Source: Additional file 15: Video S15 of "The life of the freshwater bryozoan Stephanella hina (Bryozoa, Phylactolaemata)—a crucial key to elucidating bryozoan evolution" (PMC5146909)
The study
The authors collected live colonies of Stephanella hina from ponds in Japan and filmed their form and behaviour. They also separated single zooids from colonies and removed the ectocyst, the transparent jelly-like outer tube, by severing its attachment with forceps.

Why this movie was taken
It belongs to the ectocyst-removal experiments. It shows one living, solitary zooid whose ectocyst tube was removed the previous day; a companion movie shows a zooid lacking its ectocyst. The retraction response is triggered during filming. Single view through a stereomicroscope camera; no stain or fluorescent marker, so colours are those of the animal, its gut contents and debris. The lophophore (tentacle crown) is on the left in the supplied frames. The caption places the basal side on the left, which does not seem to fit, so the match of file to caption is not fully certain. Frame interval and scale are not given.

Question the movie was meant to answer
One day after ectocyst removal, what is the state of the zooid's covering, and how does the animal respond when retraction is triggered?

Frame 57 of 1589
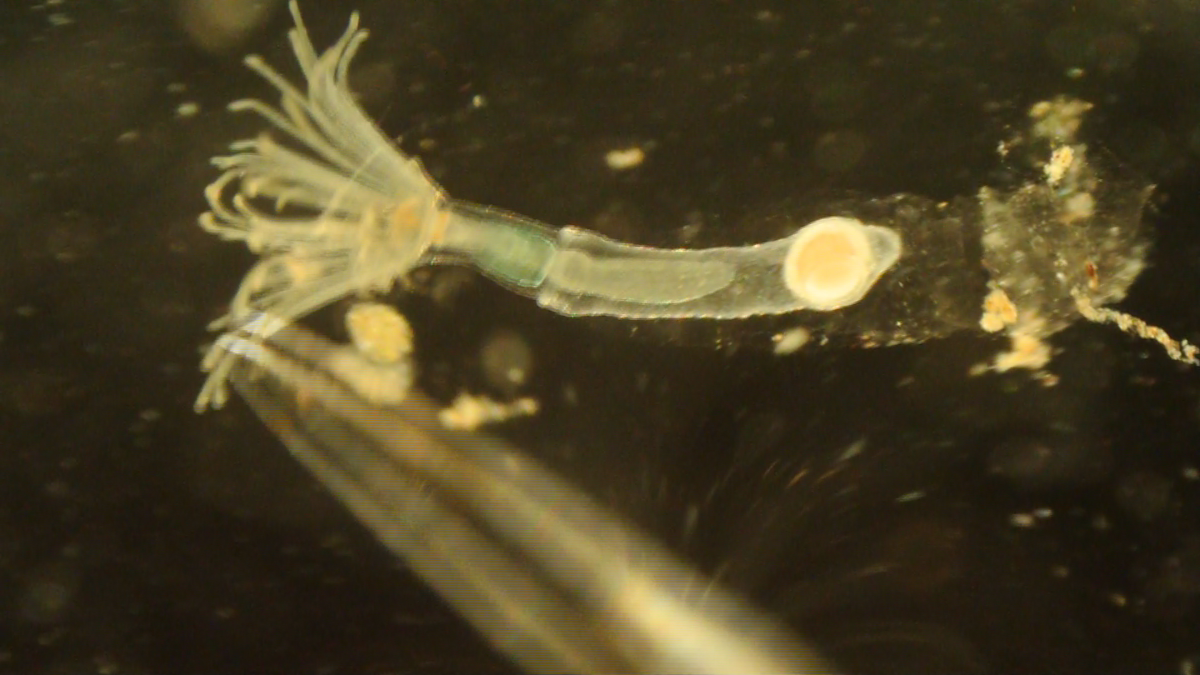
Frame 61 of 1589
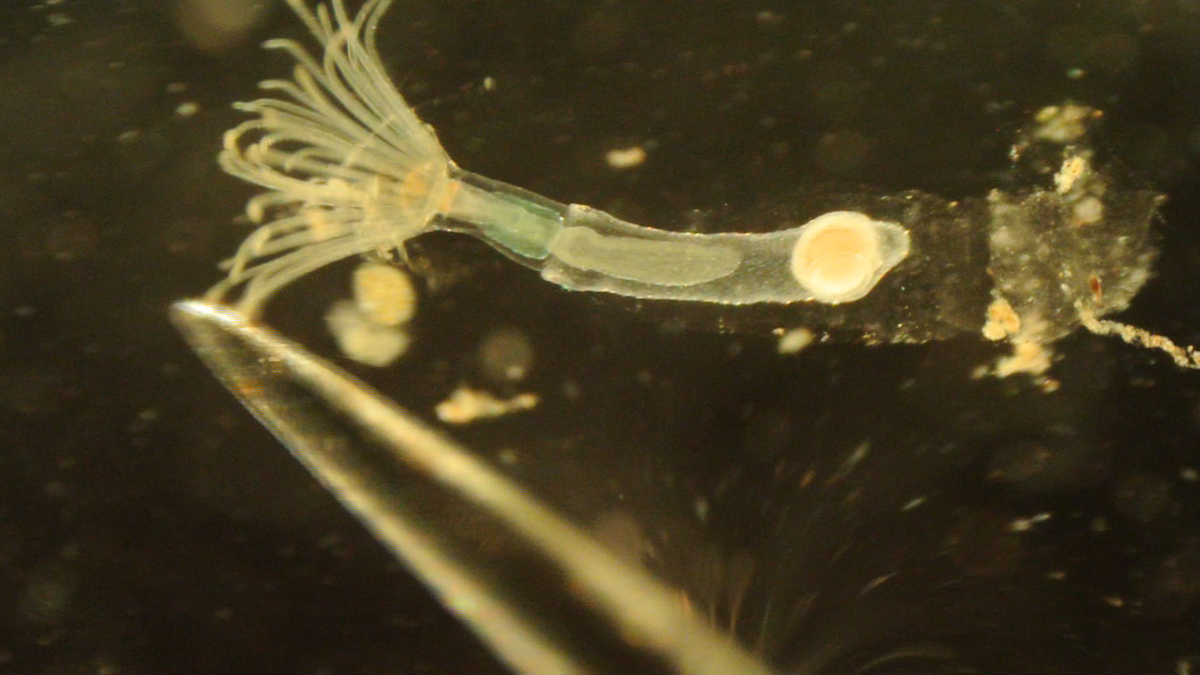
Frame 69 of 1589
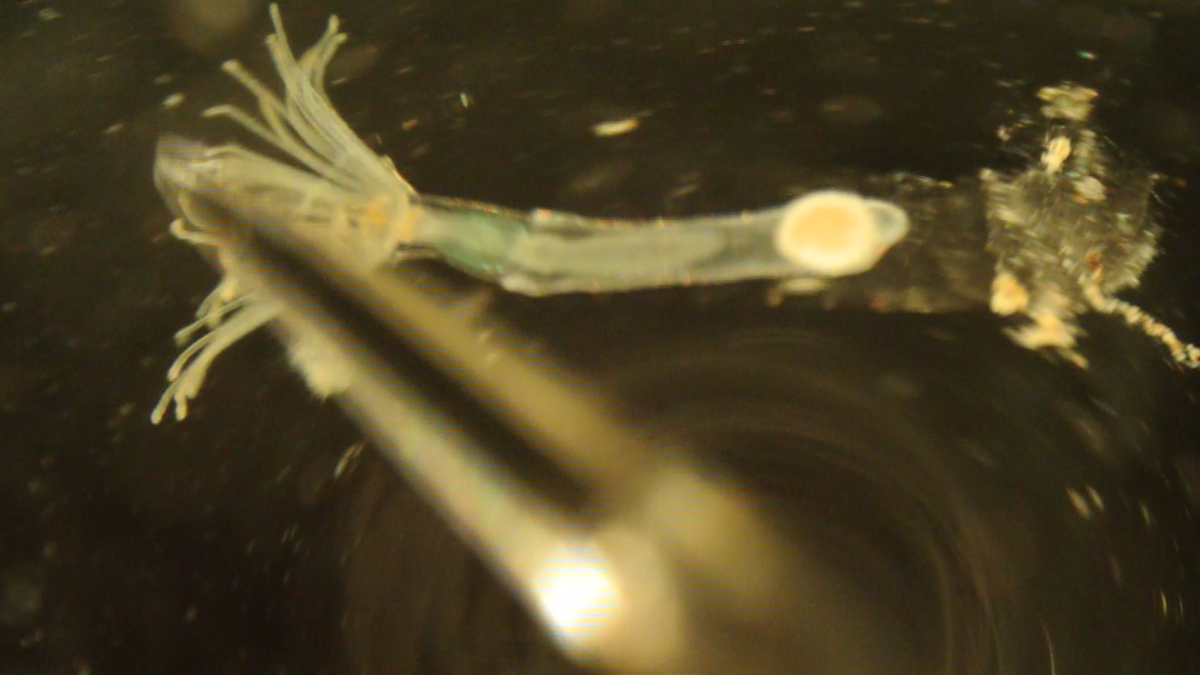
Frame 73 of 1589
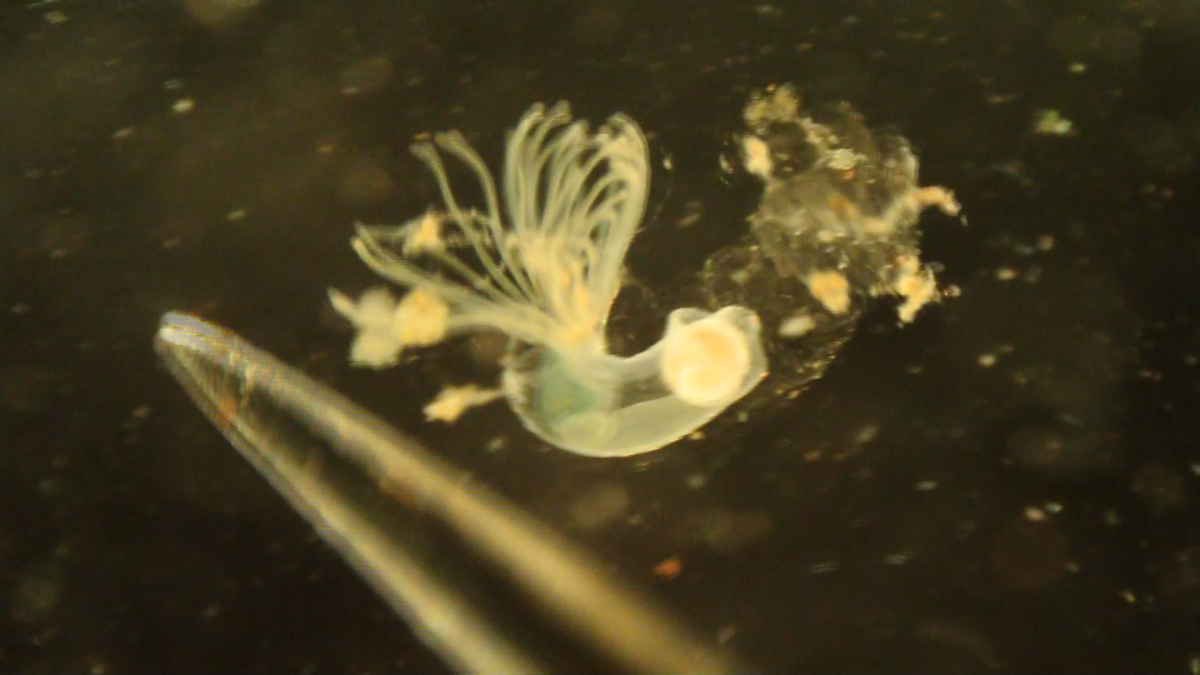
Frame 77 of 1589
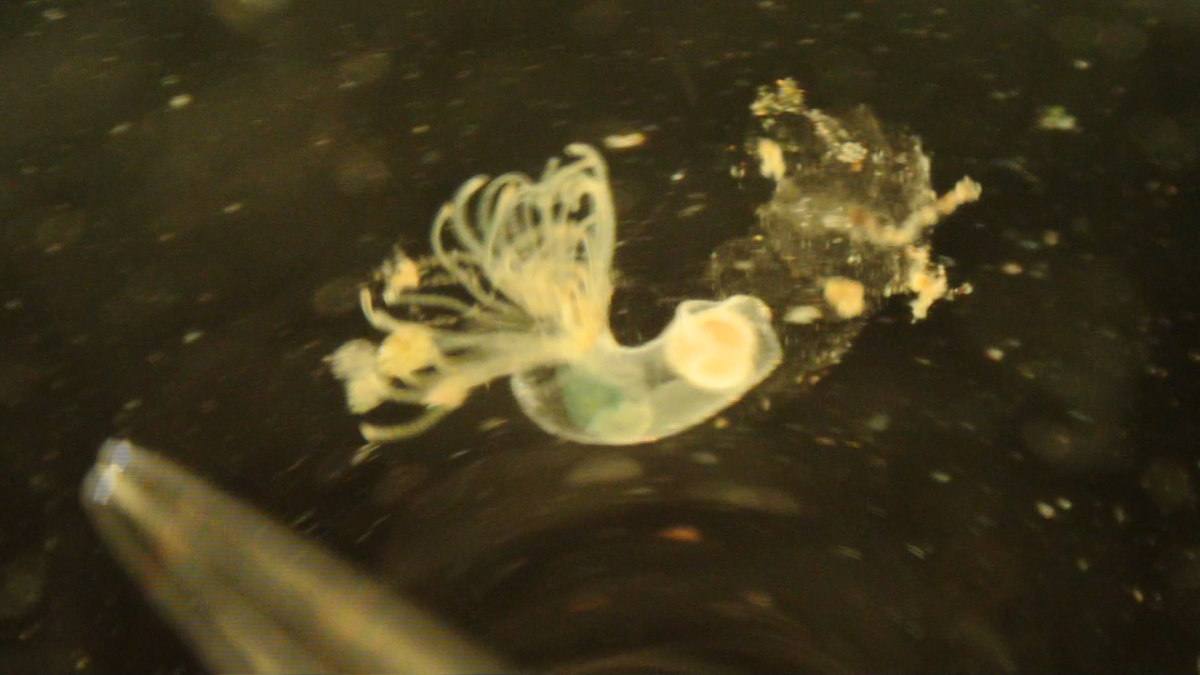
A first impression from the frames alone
Crown and base are pulled toward each other by similar amounts, like an unanchored spring. Seen: between these frames the lophophore base moves basally and the basal tip moves toward the crown by roughly similar distances, judged by eye from the contact sheets, while the trunk folds into a C. The debris-coated collar travels with the base. Inference: retractors shortening between two free ends would do this, whereas an anchored base would leave almost all the movement to the crown. This turns the missing-fixed-point explanation into a measurable ratio. The departing instrument and stirred water may have added displacement.

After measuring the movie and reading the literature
With its base loose, contraction moves both ends
In one poke of one bryozoan that had lost its jelly tube a day earlier, the crown and the loosely held base closed on each other by about equal amounts; why the crown stayed outside was not tested.

Two limits come first. No movie here shows a stripped zooid with its base truly pinned, and only one retraction with a loose base was found. The cause of failed withdrawal is therefore untested.

What is seen: in 1 event in 1 animal stripped of its jelly tube the day before, both ends moved between decoded frames 70 and 73. After a hand-estimated correction from particles, the crown end moved about 207 px and the basal tip about 196 px (ratio 0.95, range 0.77-1.16); along the body axis the ratio was 0.89 (0.66-1.18). Frames 76 and 79 agree. The end-to-end distance fell from 498 to 176 px and the traced trunk shortened by nearly half. A statoblast near the base, located automatically at frames 64 and 79, also moved, while two settled particles ended within 8 px of their places.

What goes against a simple pull: the two movements are about 107 degrees apart, not opposite, because both ends also shifted sideways by roughly 105-125 px with the instrument's sweep. Particles were displaced by tens of pixels during the strike, and one debris piece was still poorly matched and 45 px away at frame 79. Tool or water probably added the sideways part; it does not readily explain the ends closing on each other. Nor did the animal behave as a spring: the base went on creeping for hundreds of frames and recovered only partly.

In a solitary zooid still in its tube (S6, two retractions), the base shifted 2-10 px relative to the background in the first and 18-27 px in the second, with larger apparent differences mid-strike, while the gut swept several hundred pixels. A nearly fixed base there is the expected contrast, although the crown is out of view.

The most likely account is ordinary mechanics: a shortening muscle between two movable ends moves both. That the retractor does this, and that drag sets the ratio, is inferred.

The idea that holding the base would restore withdrawal met one adverse case. In S14 a stripped zooid sits in debris that ended 10-30 px from independent debris, after a lift of up to about 53 px, while its crown travelled about 255-265 px. The crown stayed outside (1 of 1 retractions tracked). Debris is not a pin, matches were modest, and the animal differs from S15 in other ways, so this only weakens the idea.

The paper states the missing-support explanation but neither its text, captions nor Fig. 7 reports base displacement; Figs 1-6 were read by caption only. The S15 caption's 'much more progressed' retraction fits this file poorly, as the tentacles never enter. What remains new is one measured ratio; the 2020 Stephanella morphology paper was not opened.

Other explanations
(a) Instrument contact or entrained water: about 20% as main source of base movement; about 60% likely to supply the shared sideways shift. For: the tool covers the crown at frame 70, sweep and shift share direction, particles are displaced by tens of px during the strike. Against: opposed axial motion, lasting shortening, and settled particles back in place while the base is not. (b) Camera or stage shift: <3%; particle residuals <=8 px at frame 79. (c) One end tilting out of the plane: 10-15% contribution; single view, collar rotates, cannot be tested. (d) Elastic recoil, a literal spring: not supported; statoblast x creeps 701 to 641 from frame 79 to 457 and returns only to 691 by 1588. (e) S14's base merely met more resistance from debris, so it is no test of anchoring: about 35%.

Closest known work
Nearest opened: PMC5146909 (the source): same animal, same cause proposed; left as new is only the measured base movement and ratio in 1 event. PMC5688826 (opened at passages): retractors run from proximal body wall to the polypide and pull crown and tentacle sheath through the orifice in phylactolaemates; no free-base mechanics. PMC4375521 (opened at passages): tube worms anchor to the tube wall with chaetae; analogous need for anchorage, no both-ends ratio. PMC7654017 (Stephanella morphology, 2020): found in search, not opened; could describe retractor insertion.

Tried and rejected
Automatic background registration at 67-76 gave few inliers (3-12), so endpoints at 79-94 served as the check and the correction at 73-79 is a hand estimate. Red-particle tracking was captured by the instrument. Statoblast segmentation jumped to the tool highlight at 70 and failed at 73. S4: base hidden. S13: zooid held and shaken by forceps. S7: depth blur, poor matches in the strike; statoblasts shifted relative to the sheath by tens of px at some frames, so it is not used as support. The other movies decode only to about half of their nominal frame counts; not resolved.

